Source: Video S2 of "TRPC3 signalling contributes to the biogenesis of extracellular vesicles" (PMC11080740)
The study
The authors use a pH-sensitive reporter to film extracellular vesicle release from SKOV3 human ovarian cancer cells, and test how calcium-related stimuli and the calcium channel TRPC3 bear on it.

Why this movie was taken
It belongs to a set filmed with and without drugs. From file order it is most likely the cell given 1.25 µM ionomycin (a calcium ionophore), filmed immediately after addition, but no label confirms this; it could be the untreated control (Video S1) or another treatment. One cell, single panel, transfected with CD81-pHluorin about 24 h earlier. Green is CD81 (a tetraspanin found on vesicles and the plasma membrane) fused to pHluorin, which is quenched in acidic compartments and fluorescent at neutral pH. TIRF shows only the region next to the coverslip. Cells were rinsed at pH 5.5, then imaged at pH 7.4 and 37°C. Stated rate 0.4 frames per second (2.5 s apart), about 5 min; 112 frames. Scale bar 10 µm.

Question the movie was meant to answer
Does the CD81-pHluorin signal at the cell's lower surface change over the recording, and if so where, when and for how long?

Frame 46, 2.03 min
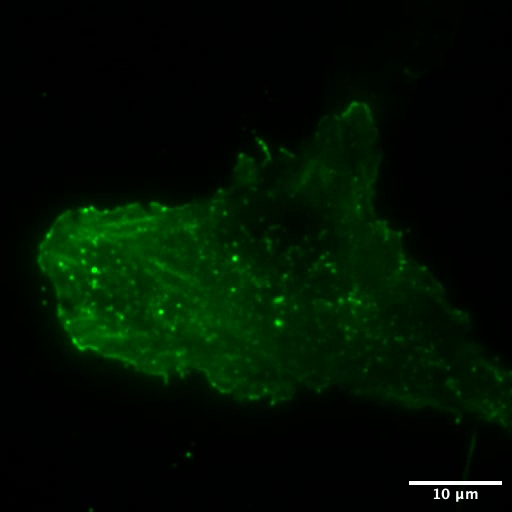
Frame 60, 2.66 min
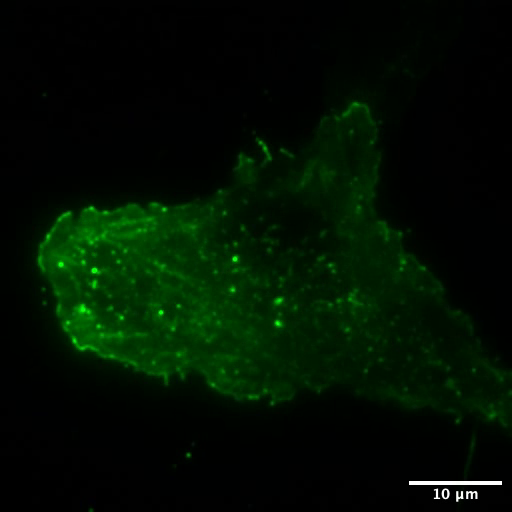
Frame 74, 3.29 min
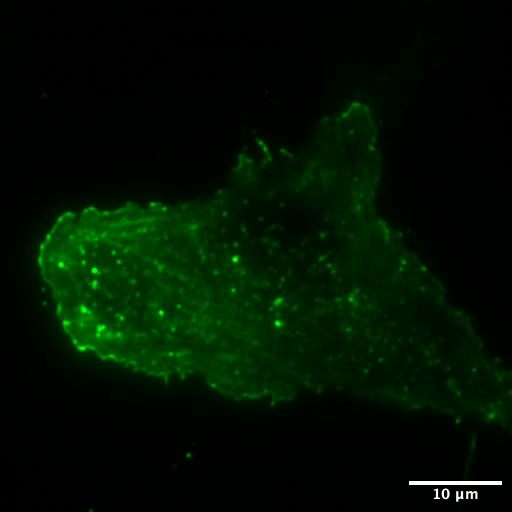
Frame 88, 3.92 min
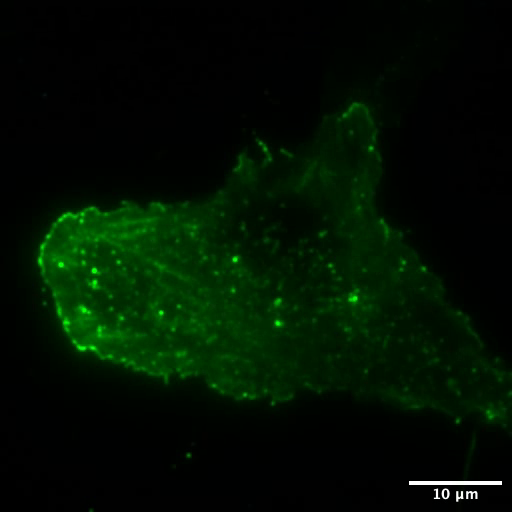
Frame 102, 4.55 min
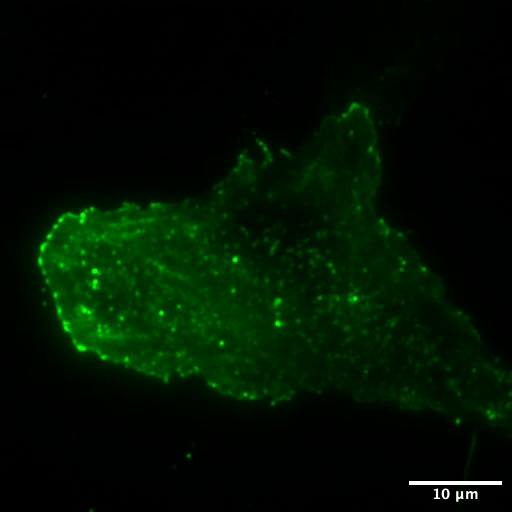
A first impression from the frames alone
The ruffled, notched rim becomes a continuous string of CD81 beads. Frames show a patchy, ruffled edge at the start. By about 2.7 min it is mostly continuous, and from about 3.8 min it carries closely spaced bright beads that sharpen to the end; the earlier measurement is that the upper rim signal more than doubled. Actin-driven closure of the notches explains the continuity but not why CD81 gathers into discrete, fairly evenly spaced dots. Inference: the beads could be tetraspanin-enriched adhesion patches, tips of tiny protrusions, or plasma-membrane buds about to shed ectosomes. The last would be a vesicle route separate from multivesicular body fusion, and it would raise the pHluorin signal without any flash.

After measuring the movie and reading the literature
One cell's slowing edge beads with CD81
In one ovarian cancer cell, the membrane protein CD81 gradually brightened along a broad edge as it filled its notches and slowed, and on one arc of that edge it broke into discrete dots in the last minute; what the dots are was not tested.

What cannot be decided comes first. This is one cell, with one colour, and none of the three other movies has a comparable moving lamella. Whether the dots are adhesions, protrusion bases, folds or buds, and whether histamine matters, is untested.

What is seen: the broad lobe starts with a faint notched border, creeps outward about 0.9 µm on average and slows. CD81-pHluorin along it doubles (68 to 140), 2.7-fold on the upper and outer arc, while the lobe interior and the rest of the cell change little. The lower lobe edge brightens too, and most of the straight upper edge only slightly.

The dots are real on the upper and outer arc. Counted with thresholds relative to rim brightness, peaks on the first 13 µm go from 5 to 10, 3 to 8 or 3 to 7, mostly after frame 91. Against steady sharpening, relative contrast there was 0.09 at frame 5, already 0.19 at frame 31, dipped to 0.15 and ended at 0.20; the other two arcs stayed flat. Gaps brighten with dots. Even spacing, 1.23 ± 0.18 µm, holds only on an arc chosen afterwards and fails over the whole rim.

In 11 of 13 dots the half-rise follows local arrival of the edge; in 2 it precedes it. Eight of 13 barely move, three shift 0.6-0.7 µm and two could not be judged. None of 17 rim spots gains its light in one dominant step, against 13 of 31 interior spots, and injected half-range steps were always detected; smaller repeated deliveries remain possible. That fits the reader's point that CD81 can rise without a flash. It does not show budding: my search for released dots missed known glass dots and was discarded.

Brightening with a contrast gain occurs in 6 of 49 overlapping edge windows here and in 0 of 92 elsewhere, still one cell.

I favour gradual membrane accumulation at a slowing edge, about 50%, with TIRF geometry close behind at 30%.

By eye, Fig. 1c labels this cell histamine, not ionomycin. Two further histamine cells in Fig. 5c show no obvious bright lobe rim, against a general effect. The paper's event finder keeps sudden rises, and I found no mention of the rim in what I read. The nearest opened result is adhesion and actin proteins, then myosin X, gathering at leading-edge points; only the CD81 version is new. A membrane dye and an adhesion or actin marker in several moving cells would decide.

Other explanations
(1) TIRF geometry or proportional brightening of edge unevenness already present, about 30%. For: peaks and gaps rise together, contrast flat on 2 of 3 arcs. Against: peak count doubles on relative thresholds on the first 13 µm, late. A membrane dye would decide.
(2) Plasma-membrane buds about to shed ectosomes, about 6%. For: discrete, gradual, CD81-rich. Against: none was seen by eye to leave; but my search for released dots did not recover the known glass dots near the edge, so it counts for nothing. Dot widths 0.34-1.31 µm do not separate a bud from a patch.
(3) MVB fusion at the edge, about 6%. Against: no dominant step in 17 of 17 rim spots. Many small deliveries (<=25% of range) or fusion in the lobe followed by spread remain possible.
(4) Pearling or migrasome-like swelling of an edge fold, about 5%. Against: no retraction fibre seen; regular spacing not robust.
(5) Focus, drift, compression or clipping, about 3%. Against: interior and right rim change little, sharpness steady.

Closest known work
Nearest opened: PMC5651867 (keyword passages). TIRF: actin, Arp2/3, vinculin and integrin gather gradually at discrete leading-edge points, then myosin X moves laterally, clusters and starts filopodia. Same: gradual dots at a leading edge. Differs: no tetraspanin; dots lead to filopodia.
PMC9950420 (passages): TSPAN4 slowly recruited to swellings on retraction fibres. Differs: retraction fibres, mobile swellings, 4 h movies.
PMC5839777 (passages): CD63/CD81/CD9-pHluorin TIRF, sudden fusion signals, CD9 read as membrane deposition. No edge beading in the passages read.
PMC7190671 (passages): pHluorin-CD63 deposits left outside cells; cites MVB fusion 1-2 min before adhesion. Differs: deposits, not the live rim.
PMC8289845 (opened, no keyword match, nothing read).
Abstracts only: PMC12203959 (tetraspanins often enriched in curved structures), PMC4543927 (lamellipodin clusters Ena/VASP).
Left as new: CD81 itself forming dots slowly on an intact slowing lamella, in one cell; function and identity unknown.

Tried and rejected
First rim trace: drift correction failed and glass dots entered the outline; redone.
Fixed-threshold bead count: biased by brightening; replaced by relative thresholds.
First step test: interior spots were chosen for large steps and smoothed differently, hence circular; replaced by spots not chosen for steps, one measure and injected steps.
First mobility test: window too narrow to show moves above 0.4 µm and only 10 beads; repeated on 13.
Released-dot search: failed to recover the known glass dots, discarded.
Even spacing over the whole rim: not supported.
Whole-cell rim median was flat (38 throughout) and only the bright tail rose (p95 80 to 104): that measure follows the moving edge, and shows the effect is confined to part of the outline.
Treatments of s001 and s004 not matched to a figure; s005 matches the 0.1 µM GSK panel of Fig. 3a by eye.

